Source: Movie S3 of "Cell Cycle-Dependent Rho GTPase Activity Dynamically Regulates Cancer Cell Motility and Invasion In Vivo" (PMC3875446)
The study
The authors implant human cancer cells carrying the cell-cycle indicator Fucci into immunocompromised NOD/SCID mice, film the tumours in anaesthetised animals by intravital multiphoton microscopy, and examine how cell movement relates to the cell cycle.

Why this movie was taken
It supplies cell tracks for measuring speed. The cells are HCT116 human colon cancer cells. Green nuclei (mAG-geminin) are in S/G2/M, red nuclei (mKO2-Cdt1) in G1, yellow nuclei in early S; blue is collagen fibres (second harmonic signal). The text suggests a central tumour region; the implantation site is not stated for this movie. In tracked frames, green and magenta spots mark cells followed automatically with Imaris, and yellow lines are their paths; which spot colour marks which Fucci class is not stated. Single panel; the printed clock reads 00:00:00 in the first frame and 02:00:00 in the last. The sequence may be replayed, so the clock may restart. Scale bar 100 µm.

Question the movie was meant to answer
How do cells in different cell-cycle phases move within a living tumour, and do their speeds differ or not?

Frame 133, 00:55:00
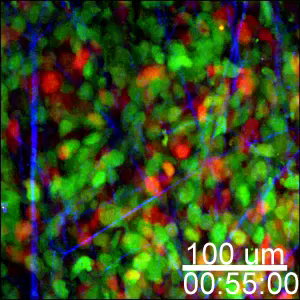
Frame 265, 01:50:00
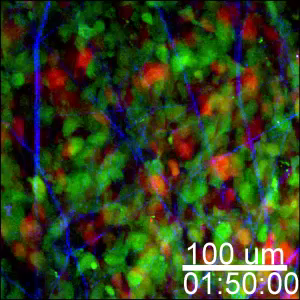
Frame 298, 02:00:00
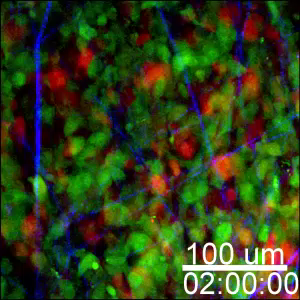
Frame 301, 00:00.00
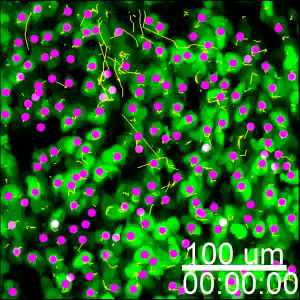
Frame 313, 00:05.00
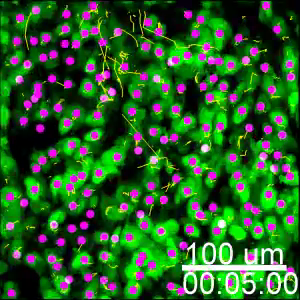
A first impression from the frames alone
A small geminin-positive nucleus switches from creeping to fast movement along a narrow gap, then rounds up. Seen: between about 01:00 and 02:00 one small geminin-positive nucleus moves about 60 µm past neighbours a nuclear width away that stay put. It creeps at first, covers about 30 µm in 15 minutes, then slows and rounds. Inference: this is one cell changing its motile state while in S/G2/M. The rounding could be arrival in an open space, pre-mitotic rounding or a host cell pausing. Its nucleus is smaller than most neighbours, so HCT116 identity is not secure.

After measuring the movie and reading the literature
A parked green object stretches, then darts away
In a living mouse tumour, one small object carrying the green S/G2/M label sat still for about 40 minutes or more, stretched to about 20 µm while its rear stayed put, covered about 30 µm in 15 minutes, then slowed and became round again; whether it is a cancer cell is not settled.

The tests that would settle what this object is cannot be run here: no human-specific or membrane label, no raw z-stack, no time points between 5-minute steps and none after two hours. What follows is one object in one of four movies.

A small green object leaves its place and crosses the upper-left of the tumour. It is parked at 50-65 min, in steps of about 1 µm, and a spot is there from about 25 min. Its front then advances about 10 µm while its rear stays, giving a waisted body about 20 µm long from 70 to 85 min. The rear lobe fades, and the object covers about 30 µm between 90 and 105 min, 2 µm/min. It slows and ends round, 58 µm away. Fifty-five slow neighbouring nuclei shift by a median of 6 pixels in the last hour, so tissue movement cannot explain it.

Could several nuclei have been joined? Green signal leaves the start and a similar amount appears at each later site. Of 11 large transient gains in the field from 30 to 110 min, six lie on this path. Against one object: summed lobe signal rises about 20% at 70-80 min, a dim blob near the route at 100 min makes a strict link test fail, it touches a bright cell until 110 min, and Imaris spots stay behind or coincide. I put one object at about 80%.

Identity is open. Colour ratios and fading match stationary green nuclei. But it is smaller than the median green nucleus, and two other movers in this field also look small and are visible only briefly. A host phagocyte carrying green material remains a serious rival. HCT116 is only about 45-50% likely.

The final rounding returns it to its starting shape, also nearly reached at 95 min, so mitosis or open space need not be invoked. The "creep" is mainly a stretch with a fixed rear. One saltatory step is seen; a lasting change of motile state, and squeezing through a gap, are inferred.

The source paper reports faster green cells and plots spiking single-cell speeds (Figs 1E, S3), but the parts read do not describe this event; Figs S1 and 6 do not show it. The nearest known result is in collagen gels, where HT1080 nuclei deform, then round during speed bursts, more strongly in G1. Neither other mover here showed a parked phase, stretch and dash (0 of 2); the other movies gave no informative test. This is a single example of known behaviour, of uncertain cell type.

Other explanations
- Host leukocyte, or phagocyte carrying green material (about 30%). For: size near 8 µm, speed, other small transient movers, myeloid cells persist in NOD/SCID mice (established knowledge). Against: colour ratios and fading like geminin-positive nuclei, limited by display scaling; swallowed mAG would pass.
- Several nuclei linked into one path (about 20%). For: a bright object appears at (143,28) at 105 min with no bright precursor nearby at 100 min; the authors' tracker keeps a spot at the start site, holds several along the route and overlays two on the final object; lobe sum rises. Against: serial gain and loss, rare elsewhere.
- Carriage by blood flow, mentioned by the authors for this movie (about 5%). Against: long parking, slow stretch, only 2 µm/min.
- Tissue drift (under 2%): neighbours did not follow.
- Mitotic rounding or division (under 5%): no enlargement; no dispersal of green signal noticed by eye.

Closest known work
- PMC6627020 (Krause 2019; passages read), nearest: Fucci HT1080 nuclei deform in confining collagen, then round during speed peaks (0.87 against 0.15 µm/min). Same: deformation, rapid advance, rounding. Differs: in vitro; about half a nuclear diameter per peak, here about 30 µm; fluctuations stronger in G1, and S/G2 cells slow in confinement.
- PMC4227649 (Gligorijevic 2014; passages read): intravital breast tumour cells, slow (2-15 µm/h) and fast (22-250 µm/h) locomotion; switch seen per field over 48 h of treatment. This 120 µm/h leg is in the fast range. Differs: no cycle reporter, not one cell switching.
- PMC3875446 (source; passages read).
- PMC8234170 (not opened; abstract opening only): nuclear deformation and fast motility on thin collagen fibres.
Left as new: one in-vivo sequence in a green-labelled object.

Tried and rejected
- First averaging script failed on missing frames; redone.
- Strict chain test (both ends empty) found another mover but not this object: a dim blob lies near its 95-min position and some steps are short. The gain test found it.
- Linking by position alone: only 3% of blobs in the field centre can be chained 55 µm over the same period, so the path is not a trivial product of crowding.
- Pre-mitotic rounding: final area no larger than at the start.
- Blue tint at 70-85 min is taken as overlap with a collagen fibre beside part of the route, since net blue is low before and after.
- Red-channel gain test at a lower threshold (2500) gave 3 scattered gains and no chain; this does not compare phases.
- Gain test on S1 and S2: uninformative.

